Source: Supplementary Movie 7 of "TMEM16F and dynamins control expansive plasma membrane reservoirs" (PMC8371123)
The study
The authors raise cytoplasmic calcium in cultured mammalian cells and test what the lipid scramblase TMEM16F and the membrane adapter dynamin do to plasma membrane area, and which internal membranes may be involved.

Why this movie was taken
The text cites it for cells expressing VAMP proteins (vesicle membrane proteins) during calcium elevation. Green is most likely VAMP4 tagged with pHluorin, which is dim in acidic compartments and brighter at neutral pH; which VAMP is shown is not stated. Red is Trypan Blue (TB), a dye that does not cross the membrane and fluoresces when bound to surface sugars and proteins; "+ TB" marks when it is present. Panels: green left, red middle, overlay right. Live confocal imaging, normally at 37 °C. The cell line and the way and time calcium was raised are not stated for this file. The printed clock runs from 00:00 to 05:44, read as min:s, about 8 s per frame over 44 frames. No scale bar seen.

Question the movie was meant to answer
Does the green signal change in brightness or location during the recording, and how does it compare with the TB labelling?

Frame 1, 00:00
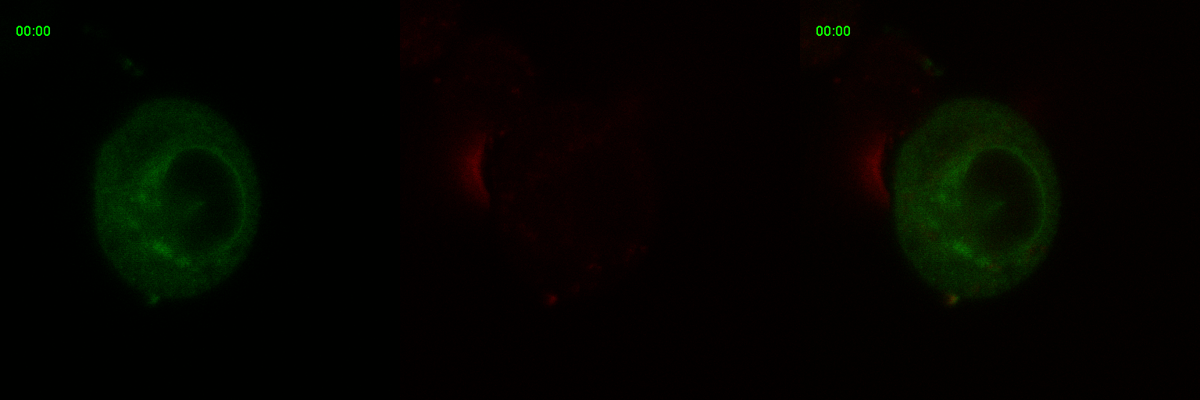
The cell is at its starting state, with most of the visible reporter inside it and little at its surface. VAMP4, the likely reporter, is a SNARE that normally cycles between the trans-Golgi network, endosomes and plasma membrane. Its pHluorin tag should face the lumen, so it is quenched in acidic compartments and would brighten if they fused with the surface and met neutral medium.

Here the reporter fills the cytoplasm finely, rims the dark nucleus and brightens in patches beside it. The rim suggests protein in the nuclear envelope and the continuous endoplasmic reticulum, whose neutral lumen leaves pHluorin bright; the patches are probably Golgi or nearby endosomes. Acidic stores could be present but nearly invisible. The cell edge shows no distinct bright rim.

Trypan Blue reports surface-accessible sugars and proteins, but "+ TB" is not yet displayed. The weak signal on this cell, the crescent beside it and the small spot at its margin may therefore be autofluorescence or residual dye.

In the study, raised calcium activates TMEM16F, which scrambles lipids between leaflets, and the plasma membrane can expand greatly. The test is whether VAMP-bearing vesicles supply that membrane: if so, reporter should appear or brighten at the surface along with new Trypan Blue binding. No such response is visible yet.

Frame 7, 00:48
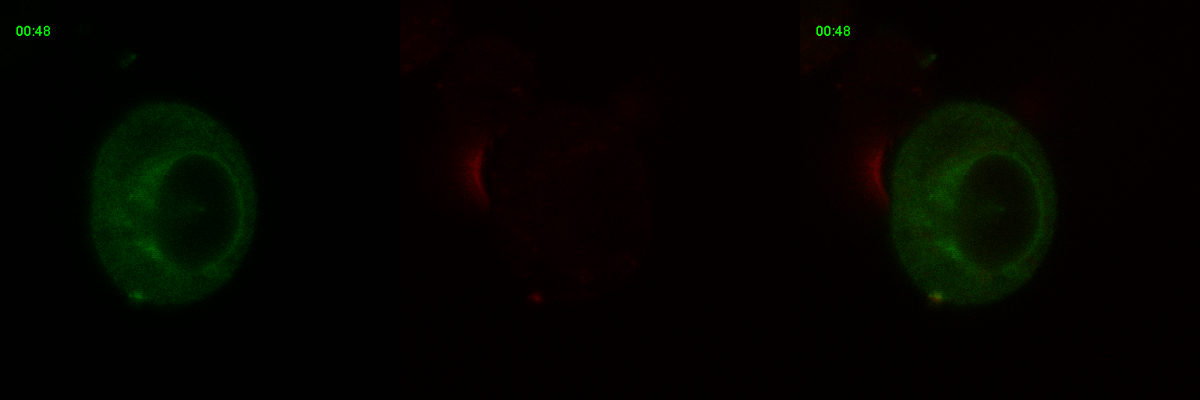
The cell still holds its reporter inside and shows no sign of large-scale membrane delivery: no continuous reporter rim has formed at its edge, the Trypan Blue channel shows no new surface signal, and "+ TB" is still absent. If calcium has already been raised, which the movie does not mark, the surface response has not begun.

The bright patches beside the nucleus soften gradually into the surrounding cytoplasm, while the nuclear outline becomes a fuller oval. Golgi or endosomal membranes may be rearranging, or the cell may be shifting through the optical section. The persistent nuclear rim and the faint streak within the nucleus, probably an envelope fold, fit reporter in the nuclear envelope and ER.

The spot at the cell margin sharpens and brightens around 00:16–00:24, then fades and blurs by 00:40. Vesicle fusion could briefly unquench pHluorin, but the accompanying sharpening in the other channel makes a small bleb or attached particle passing through focus more likely.

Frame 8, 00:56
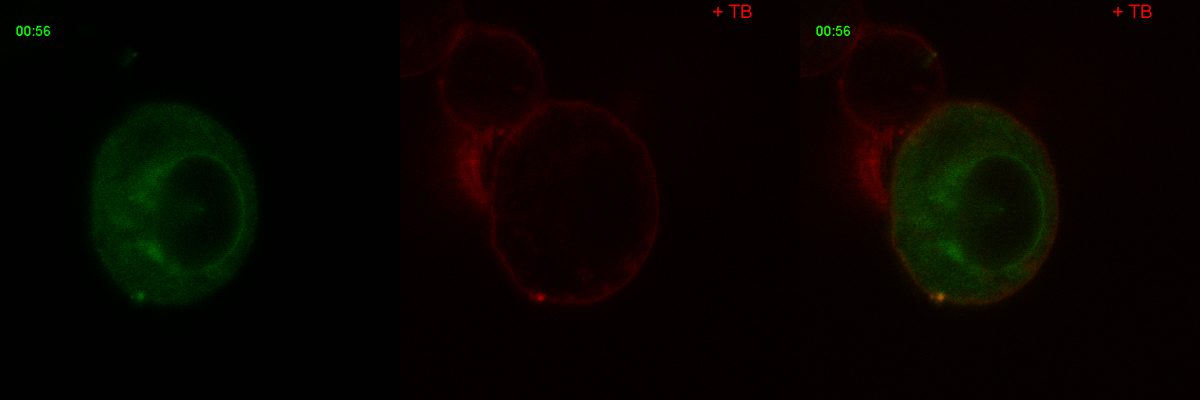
The cell's existing surface is now being labelled from outside. Within one 8 s interval of "+ TB" appearing, Trypan Blue draws a thin, nearly continuous line around the cell, and around an adjoining cell with almost no reporter. Such fast labelling fits dye binding to sugars and proteins already exposed, so by itself it does not show new membrane being delivered. It sets the baseline against which later growth or extra binding can be judged.

The plasma membrane still excludes the dye, since the cytoplasm and nucleus stay dark apart from faint patches present earlier. The reporter keeps its place, and its brightness just beneath the surface stays within about 2% of its level before dye. Trypan Blue is known to act as a membrane-impermeable quencher of GFP (PMC13252647), so reporter facing the medium should have dimmed. Little of it therefore seems exposed at rest, and the cortical signal is mostly inside closed compartments.

The marginal spot binds more dye, which fits surface-exposed material such as a small bleb or attached debris. The crescent alongside also broadens and brightens, probably dye-binding material from a neighbouring cell.

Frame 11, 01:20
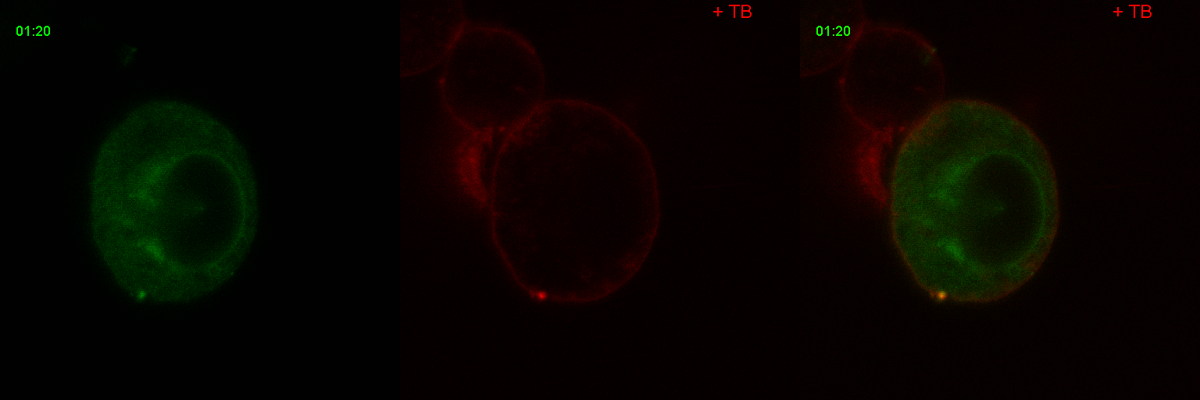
The cell holds steady with its surface labelled and shows no membrane expansion yet. Trypan Blue reached its thin rim within one frame and has barely strengthened in the following 24 s, as expected if the dye quickly equilibrated with sites already exposed. Continued delivery of new membrane should have thickened or brightened that line, or enlarged the cell, and neither is seen. The neighbouring cell's rim is equally stable.

The reporter stays in the cytoplasm, perinuclear patches and nuclear envelope, without forming a surface rim, so any VAMP-bearing stores remain largely unfused. The marginal spot's reporter signal rises at 01:04 and falls back by 01:12 without spreading along the membrane, which again fits a small bleb or particle moving in focus better than sustained exocytosis.

Faint dye signal just inside the edge near the crescent is probably sloping or folded plasma membrane; the cell interior otherwise still excludes the dye, so its membrane remains intact.

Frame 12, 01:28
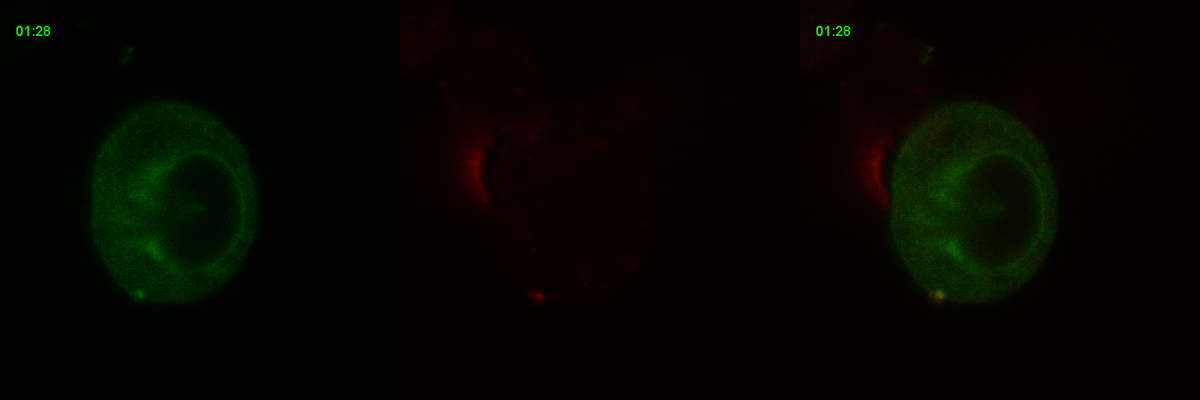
The cell's surface gives up its dye within a single 8 s interval. As "+ TB" disappears, the thin Trypan Blue line is lost from this cell and its neighbour almost completely, so binding to surface sugars and proteins is quickly reversible and the line reported sites in contact with the medium. This probably completes a resting-state measurement, against which a second exposure could be compared after calcium rises.

No bright dye-filled vesicles remain inside, so roughly half a minute of labelling left little detectable endocytic uptake. The faint interior patches are close to their level before dye, probably mostly autofluorescence. The crescent and the marginal spot keep dimmer signal; both were visible before the dye, so they may combine autofluorescence with slowly released dye.

The cell's size and outline hold, and the reporter stays in the cytoplasm, perinuclear patches and nuclear rim. Loss of the line therefore reflects dye washout, with no sign of membrane retrieval or VAMP redistribution.

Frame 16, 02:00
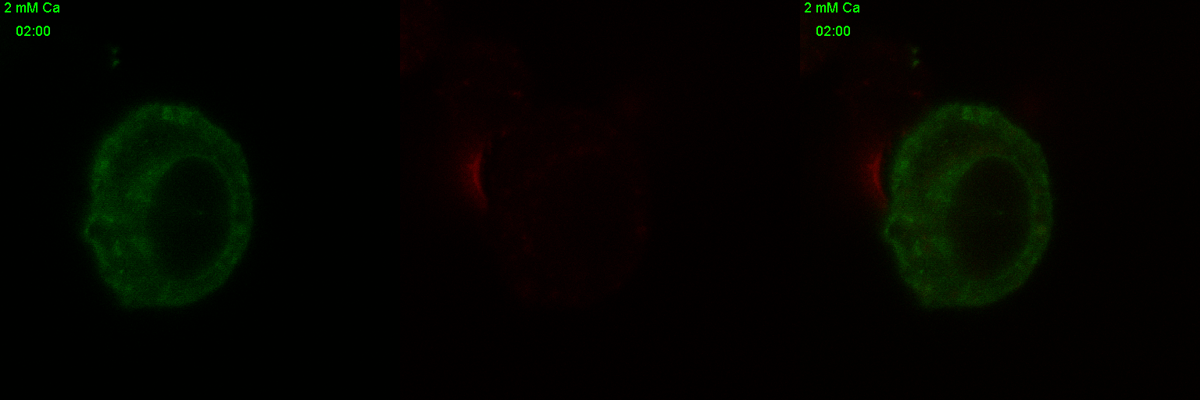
The cell begins to respond to calcium around most of its periphery. It stays steady until 01:44, then changes in the first frame marked "2 mM Ca" (01:52). This supports the earlier dye exposure being a pre-calcium baseline, although how calcium enters is not shown.

Reporter beneath the surface brightens by about a fifth within that single 8 s interval, nearly all the way round, and by 02:00 it also forms brighter cortical patches, while the perinuclear patches dim. Fusion or opening of acidic VAMP-bearing compartments at the surface would unquench pHluorin in this way and at this speed. The nuclear profile also grows fuller, so a changed optical section or cell shape could account for some of the perinuclear loss, and ER crowding toward the cortex remains possible.

A small bulge, its thin reporter-bearing edge around a darker interior, pushes out from the cell margin and is larger by 02:00, and the smooth outline becomes irregular. Cortical contraction or local membrane excess could raise it. The cell is hardly larger, so large-scale expansion is not yet evident. With Trypan Blue absent, exposure of the reporter or of new membrane cannot be tested. The marginal spot was fading before calcium, so its loss is probably unrelated.

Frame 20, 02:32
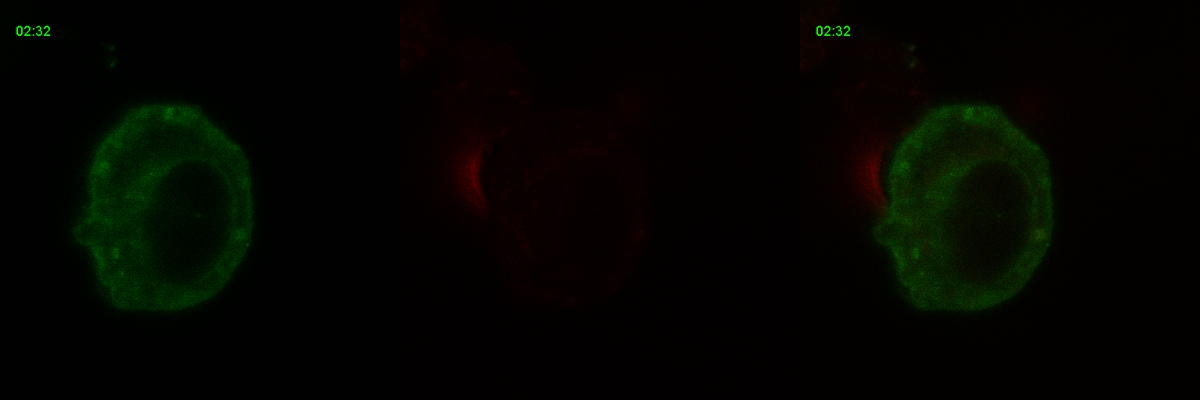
The calcium response continues as peripheral reporter gain and local bulging. By 02:16 reporter beneath the surface is roughly a third above its level before calcium around nearly the whole cell; it then holds steady after the "2 mM Ca" label disappears at 02:24. It forms a broad, uneven cortical band with brighter patches, one of them beside the nucleus, in place of a sharp surface line. That wide distribution fits VAMP-bearing membrane opening or fusing over most of the periphery, though ER pushed outward or a changed section could contribute.

The bulge keeps growing after the label goes, advancing about 1 µm further by the scale bar briefly shown, without retracting. The lower cell edge moves out by just under 1 µm at 02:08 and then holds, so the whole cell still shows no large expansion.

The bulge changes from a thin reporter-bearing edge around a dark space to a blunt projection with diffuse reporter inside. This fits a bleb in which cytoplasm and ER follow membrane lifted from the cortex, driven by pressure or loosened attachment. Fresh membrane could be feeding it, but unfolding of existing surface or a tilted view would look similar. Without Trypan Blue, newly exposed membrane remains untested.

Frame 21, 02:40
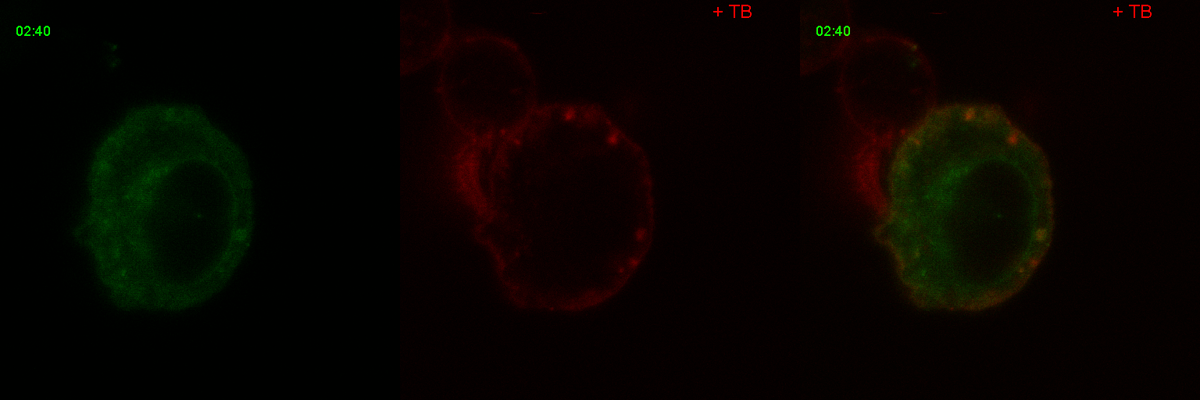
The calcium-exposed cell now has dye-accessible membrane just beneath its edge as well as at its surface. Within one interval of "+ TB" returning, Trypan Blue marks a broader, uneven rim and several bright cortical spots, and total labelling is about one and a half times the baseline exposure, while the neighbour's rim stays thin and no brighter. Labelling this fast favours pockets already open to the medium, such as invaginations, folds or newly fused compartments, over endocytosis of dye during the interval.

As the dye arrives, reporter beneath the surface dims by about 30% around the whole cell, while perinuclear reporter near the Golgi keeps its brightness. The first dye exposure, before calcium, left the reporter unchanged, so this is unlikely to be general absorption of light or a focal shift. It fits Trypan Blue quenching pHluorin that now faces the medium, which means much of the peripheral VAMP has become surface-connected since calcium rose. Fusion of vesicles and opening of closed invaginations that already carried VAMP would look alike.

Some dye spots, including those at the top and beside the nucleus, coincide with reporter patches seen before the dye. Others lie where reporter is ordinary, so VAMP membrane need not supply all of the new area. The interior still excludes dye, so the membrane is intact, and the cell has not obviously enlarged.

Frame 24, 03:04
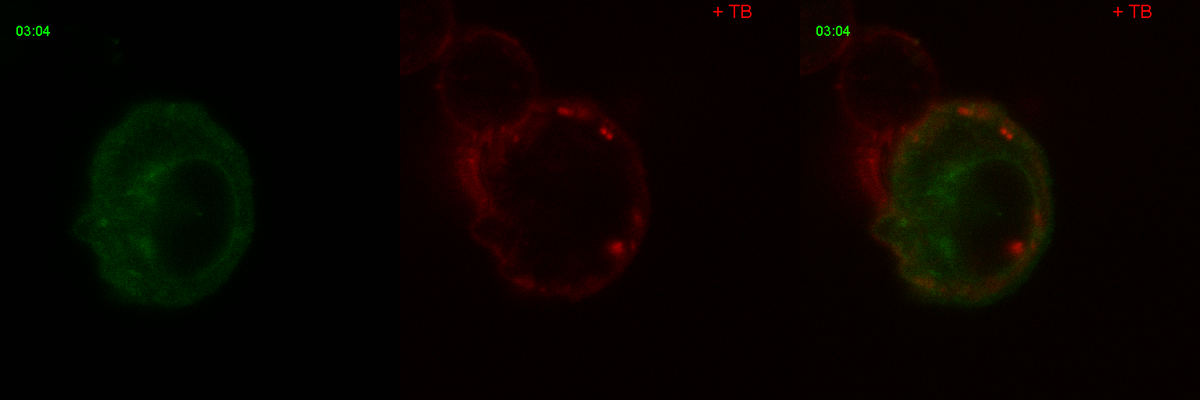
The calcium-exposed cell keeps gaining dye-accessible membrane in discrete cortical bodies, with no expansion of its outer outline. Trypan Blue reached a plateau at baseline, but here the spots brighten by about half through 02:56, while the neighbour's rim rises only about a tenth. Slow dye entry into narrow-necked invaginations, continued opening of compartments or early endocytosis could each explain this.

At 03:04 several bodies change together: those at the top elongate or split, a diffuse patch near the nucleus's lower edge becomes a bright body, and the dye appears shifted inward from the reporter's outer boundary. The cell was displaced between acquisition of the two signals in this frame, so the inward offset does not show labelled membrane moving inward, and the sharpened body probably reflects a new optical section. Retention after dye washout would test whether the bodies have sealed off.

The peripheral reporter stays dim while dye is present and its cortical patches fade, as expected if exposed pHluorin is quenched, so further VAMP delivery cannot be judged here. The bulge persists, outlined by dye, consistent with a membrane-bounded bleb.

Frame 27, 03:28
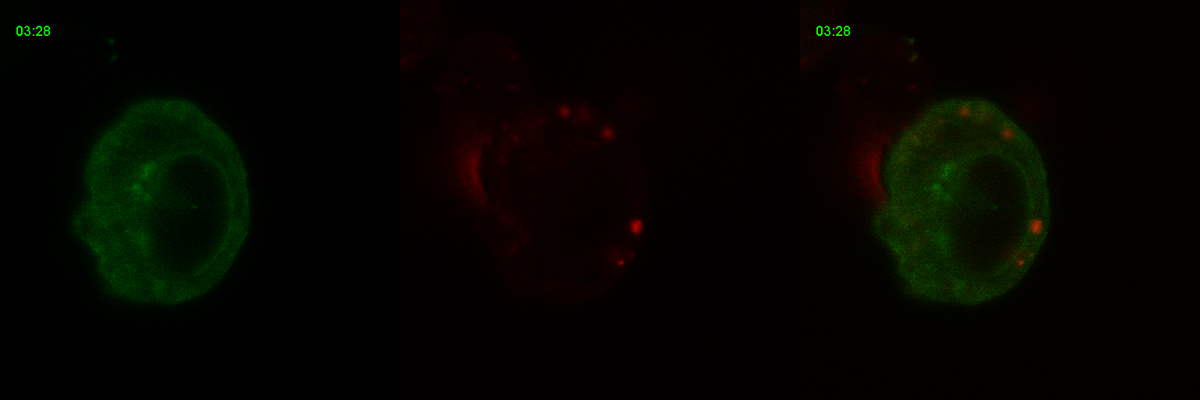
The calcium-exposed cell now holds Trypan Blue in cortical bodies that outlast the loss of its surface label, unlike at baseline, when washout left no bright vesicles. The surface line is already fading at 03:20 and is nearly gone from this cell and its neighbour once "+ TB" disappears. Retention alone does not show that they have pinched off: in a companion movie from the same study, similar dye-bearing pockets also outlast washout and then fade over minutes, as expected of narrow-necked invaginations that release dye slowly. Endocytic compartments remain possible.

The bodies differ. Those at the top persist but dim at washout; one on the nuclear side of the cortex strengthens and stays bright; the diffuse body below it mostly fades to a point. Focus shifts at 03:12–03:20, when the cell and nuclear profiles shrink and a reporter-bearing wedge reaches the intranuclear streak, which fits an infolded nuclear envelope.

Reporter beneath the surface regains brightness by about a quarter around the whole cell at 03:28, while the perinuclear patches do not. This reverses the dimming seen with dye and fits release of quenching, so VAMP facing the medium is probably still in place. The retained bodies show little matching reporter enrichment. The cell has not enlarged.

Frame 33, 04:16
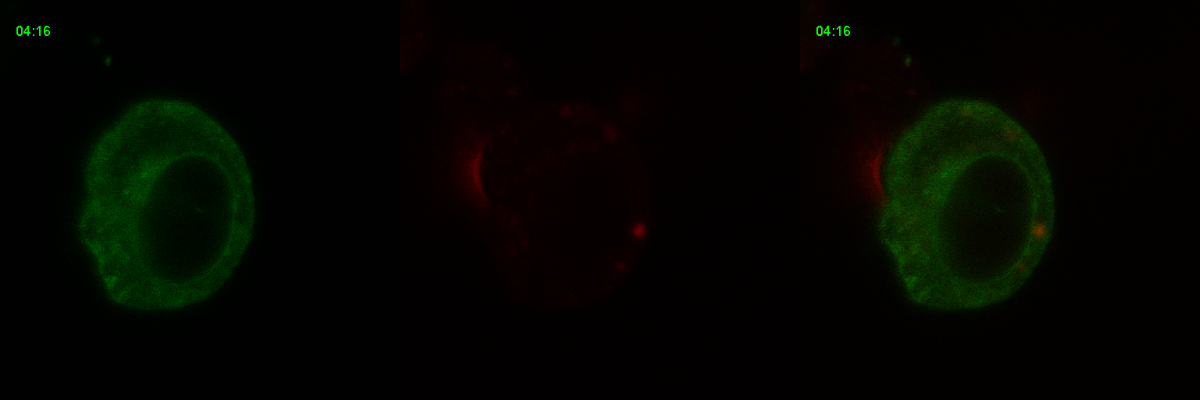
The calcium-exposed cell is slowly losing dye from its cortical bodies at different rates, which suggests that they still reach the medium through narrow openings. The bodies at the top dim and blur by 03:44 and have lost about 60% of their signal by 04:16; the small one below the nucleus loses nearly half. The brightest body, between nucleus and surface, keeps about 60% of its signal 48 s after washout, whereas the surface line was lost within about 8 s. None visibly travels inward. Focal drift or bleaching could also cause some of the fading.

The reporter's perinuclear patches soften into a diffuse band by about 03:44, and the nuclear profile becomes broader with a clearer rim. Golgi or endosomal membrane may be dispersing, but the wider nucleus suggests a changed optical section. Reporter brightens gently through cortex and interior alike, so this rise is not specific to the surface. The cell edge looks slightly more defined, with small bright streaks near the bulge at 04:16. The bulge flattens by about half a micrometre, perhaps retracting, and the cell outline grows only about 5%, so the cell shows no large new expansion without added calcium.

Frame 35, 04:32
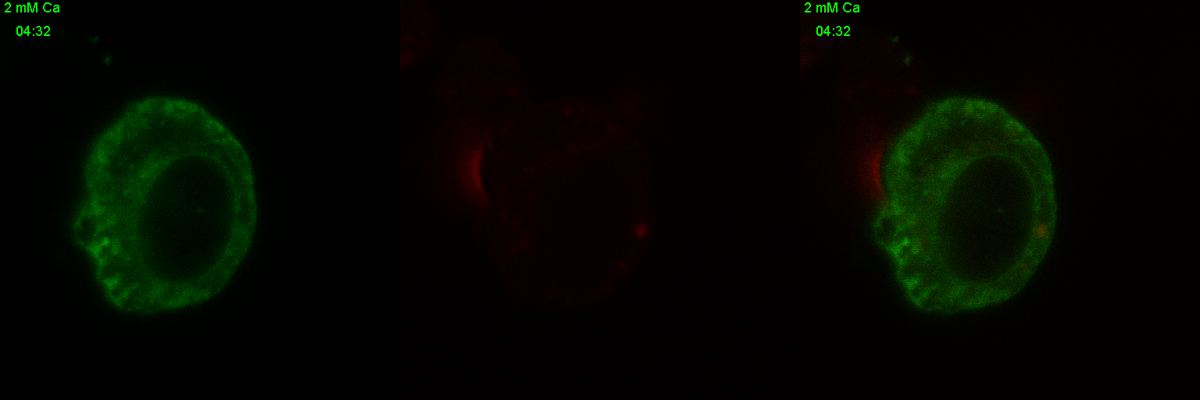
The cell responds to a second calcium exposure within one 8 s interval, again around its whole periphery. Because the first "2 mM Ca" label was followed by the same kind of change, calcium is now a more convincing trigger than chance focal drift, although small streaks near the bulge were already visible at 04:16.

At 04:24 reporter beneath the surface brightens by about a quarter all the way round, while the perinuclear band changes much less and does not visibly weaken. Fusion or opening of acidic VAMP-bearing compartments would unquench pHluorin in this way, and here internal reporter need not be lost to supply the gain. The bulge refills as a thin reporter-bearing rim around a dark space, and bright streaks and loops sharpen along the indented margin beside it, which fits folded surface membrane or ER gathered around dark, swollen spaces. By 04:32 the pattern mostly holds and the outline is about 5% larger.

The retained dye bodies persist at 04:24, then lose roughly a third to a half of their signal together by 04:32, much faster than before; those at the top are nearly gone. Calcium may have widened their openings to the medium, though the solution change or a focal shift could contribute.

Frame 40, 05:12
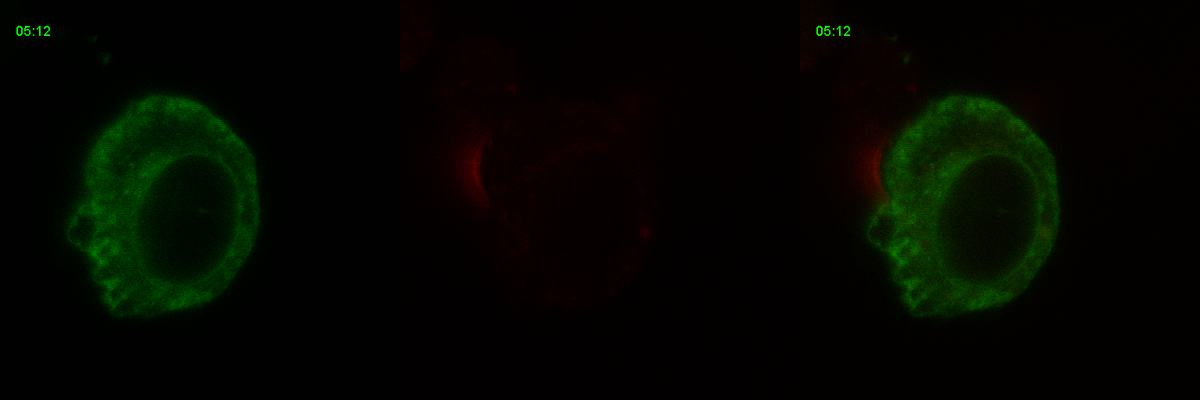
The cell keeps bulging and growing after the second calcium exposure, and the response outlasts the "2 mM Ca" label, which is gone by 04:48. The bulge widens gradually into a hollow loop, advancing nearly 1 µm, and the neighbouring streaks settle into a persistent row of small folds or loops along the indented margin. The cell's profile creeps steadily outward and is about 11% larger than just before this exposure. Added or unfolded membrane would allow this, but the nuclear profile widens slightly too, so swelling or a changed section may contribute.

During the first response, diffuse reporter soon filled the bulge. This time its interior is still dark after 40 s, so ER has probably not entered. The thin reporter-bearing edge could therefore be VAMP in the plasma membrane, or a cytoplasmic shell around a swollen compartment. Trypan Blue could help tell these apart, but it is absent. Elsewhere the peripheral reporter holds nearly all of its gain as a broad, uneven band around the cell.

The last retained dye body does not move inward. Its fading is fastest in the first two intervals after 04:24 and then slows as little dye remains, which fits my suggestion that calcium eased release to the medium, though washout flow and focus are not excluded.

